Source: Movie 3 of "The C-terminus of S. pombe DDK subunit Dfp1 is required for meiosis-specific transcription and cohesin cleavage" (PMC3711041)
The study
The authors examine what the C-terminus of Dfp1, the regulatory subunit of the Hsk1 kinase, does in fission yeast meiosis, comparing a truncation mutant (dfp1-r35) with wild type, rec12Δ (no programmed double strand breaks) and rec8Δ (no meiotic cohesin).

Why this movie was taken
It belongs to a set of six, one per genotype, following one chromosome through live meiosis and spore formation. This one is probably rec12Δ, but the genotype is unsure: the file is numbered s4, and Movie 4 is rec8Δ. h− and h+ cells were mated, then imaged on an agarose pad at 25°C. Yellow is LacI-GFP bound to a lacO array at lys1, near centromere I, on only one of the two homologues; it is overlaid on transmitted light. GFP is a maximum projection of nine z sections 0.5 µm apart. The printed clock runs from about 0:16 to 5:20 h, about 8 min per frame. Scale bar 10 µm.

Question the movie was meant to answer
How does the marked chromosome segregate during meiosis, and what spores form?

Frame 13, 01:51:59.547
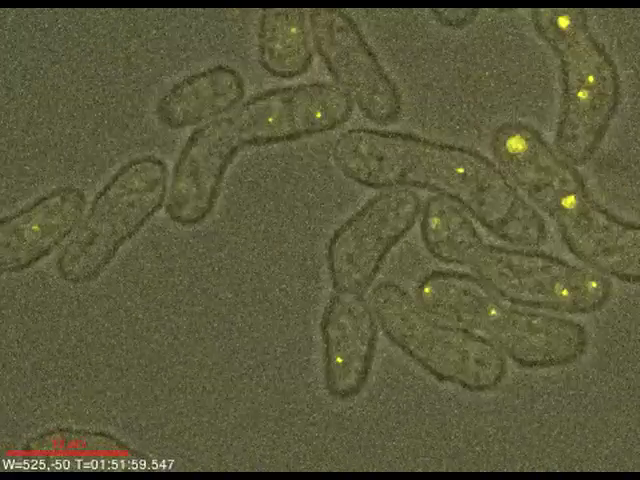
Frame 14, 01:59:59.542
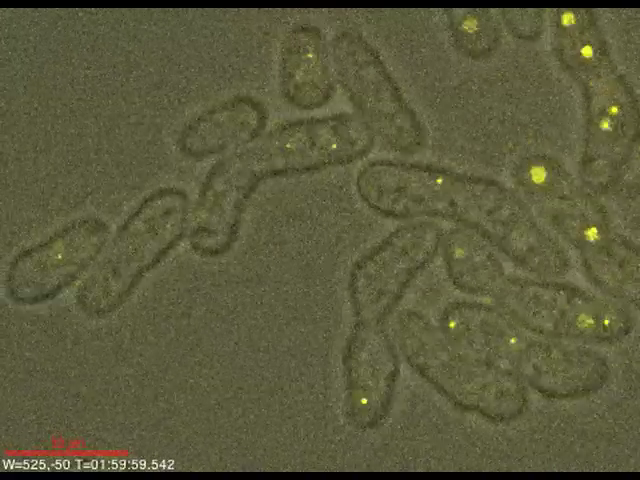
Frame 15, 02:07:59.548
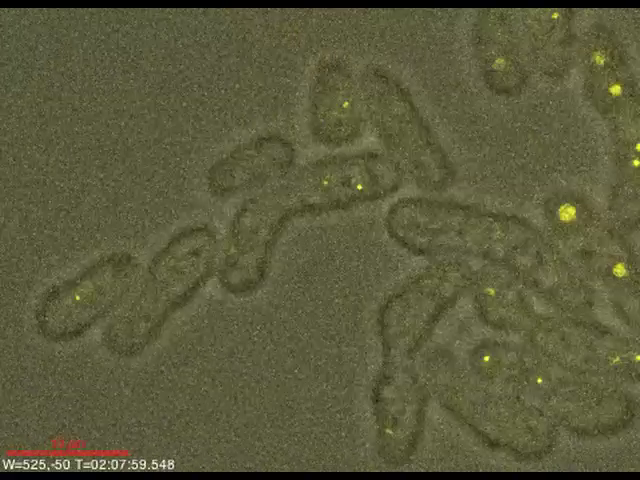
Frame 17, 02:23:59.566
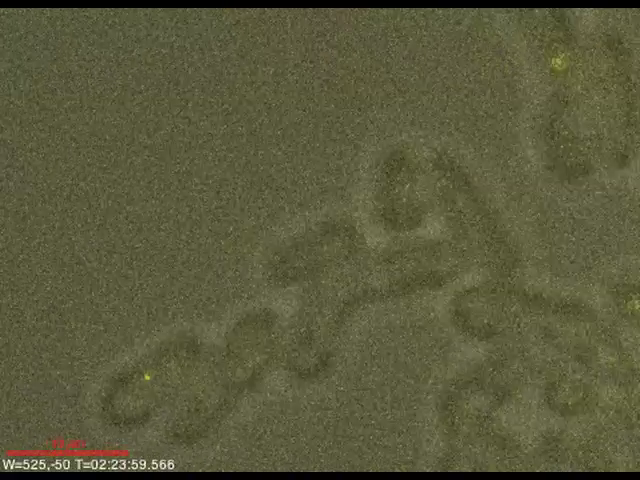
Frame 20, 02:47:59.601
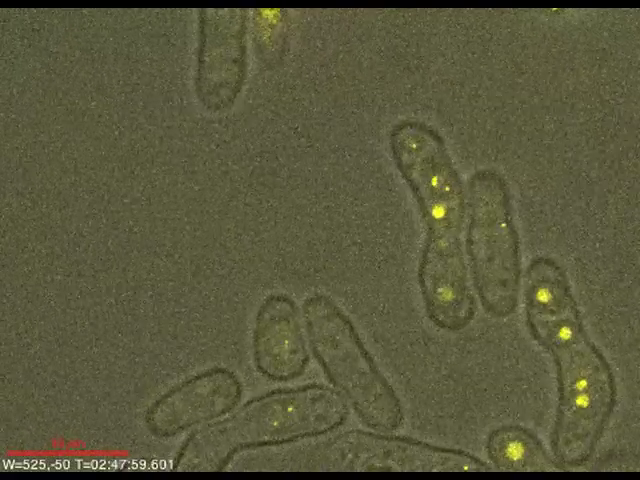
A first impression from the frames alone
Separated sisters approach again and come to lie inside one spore-like outline. Seen: the pair closed from about 5.4 µm at 1:44 to about 1 to 1.5 µm by about 4 h, and both dots lay within one oval contour until 5:04; one dot is clear at 5:12. Established: forespore membranes normally enclose individual nuclei. Inference: nuclei may be captured or fused in one spore, giving an extra chromosome copy after an apparently successful sister split. Packaging would then be a separate source of aneuploidy. Overlap of two spores in depth is the main alternative.

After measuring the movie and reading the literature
Two split chromosome copies in one spore outline
In one cell of a fission yeast mutant that makes no programmed DNA breaks, two separated copies of a marked chromosome drift back together and come to lie inside what looks like a single spore, an outcome the source paper already counts and describes.

Whether one membrane really encloses two nuclei cannot be tested here: the movie has no membrane or nuclear marker, and transmitted light is a single plane. What can be tested, in one ascus, is whether two separated copies of a marked chromosome came back together inside one visible spore outline.

They did come back. One dot becomes two at 1:36. The pair reaches 5.6 µm at 1:44, closes to 1.75 µm by 2:16, and stays mostly between 1 and 2.4 µm. That is earlier than the first reader stated.

An oval outline appears from about 4:16. At 4:40 both dots are clearly inside it, and nothing else nearby is as bright as the weaker dot. After that the second dot fades into local noise: in frames 35 to 39, between 3 and 24 other peaks in the neighbourhood are at least as high. The claim that both dots stay until 5:04 is therefore not secure. A search for a dividing line between the dots found nothing deeper than 8.3 grey levels in frames 34 to 38. The same search gave 9.8 to 17.6 for the oval's own walls and 13.6 to 18.8 for a division wall in a nearby cell in frames 36 and 37. A wall lying in the image plane would be missed.

The re-approach is not itself the defect. The one wild-type pair measured closed from 5.6 to 3.35 µm, unevenly, and one neighbour closed from 6.1 to 3.2 µm. A second neighbour opened to about 3 µm and settled at 1.6 to 1.9 µm, which is not a clean case.

The genotype is rec12Δ, because the rec12Δ row of Fig. 5A shows this field. The paper reports the outcome: rec12Δ dyads with two divisions but a single spore around two nuclear bodies. Fig. 5B draws it as class C, and Table S6 gives 29.79% of 47 rec12Δ cells against 2.56% of 39 wild type. The text's 44.68% and class B belong to a four-spore class in that table, apparently a slip.

This ascus is therefore a probable example of a published class. Two spores overlapping in depth remain the main rival. Nuclear fusion and an extra chromosome copy were not tested. Meeting of inner nuclei, as in dms1Δ (PMC5788524), is less likely because equational first divisions are rare in rec12Δ (4.26%). None of the 4 other movies opened gives a certain repeat, and two end too early to tell. Only the distance trace of one cell is left as new.

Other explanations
(1) Two spores overlapping in depth, about 14%. For: GFP is a projection and transmitted light one plane, so a dot above or below the oval would look inside it; the second dot fades. Against: no internal wall in frames 34-38 while focus changes, with a positive control that detects a wall. A wall lying in the image plane would escape this test. (2) Equational first split, inner nuclei meeting later, about 4%. For: inner nuclei meet in dms1Δ (PMC5788524); 2:24-2:40 is out of focus. Against: 95.74% of rec12Δ first divisions were reductional. (3) The second dot is noise or a granule, under 2% before 4:08 (tracked strongly); in frames 35-39 it cannot be told from local peaks. (4) Fusion into one nucleus: cannot be told.

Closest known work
Nearest: PMC3711041, the source (opened): same movie, genotype, marker and outcome, scored as class C. Left as new: only a distance-over-time trace of one cell. PMC5788524 (opened at passages): heterozygous foci in one spore are read as meiosis II mis-segregation; in dms1Δ the innermost two nuclei meet through meiosis II spindle over-elongation; the gene differs, and so do the nuclei that meet. PMC6823302 (opened at passages): rec12Δ in visual segregation assays; nothing on binucleate spores in what was read. Davis and Smith 2003 and Sharif et al. 2002 could not be read (ids tried were guesses).

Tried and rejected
Yellow-minus-blue spot detection failed on compression and scale-bar text; red+green with tracked windows was used. Abnormal re-approach was rejected: the wild-type pair and one neighbour also close. The rec8Δ identity was rejected by matching Fig. 5A. An internal wall was searched for with a positive control and not found (a check was a script error). My earlier use of frames 36-37 as secure two-dot frames was withdrawn, because peaks that high are common nearby. Double dots in s3 and s6 spores were not counted, as no wide separation was seen in the frames viewed.

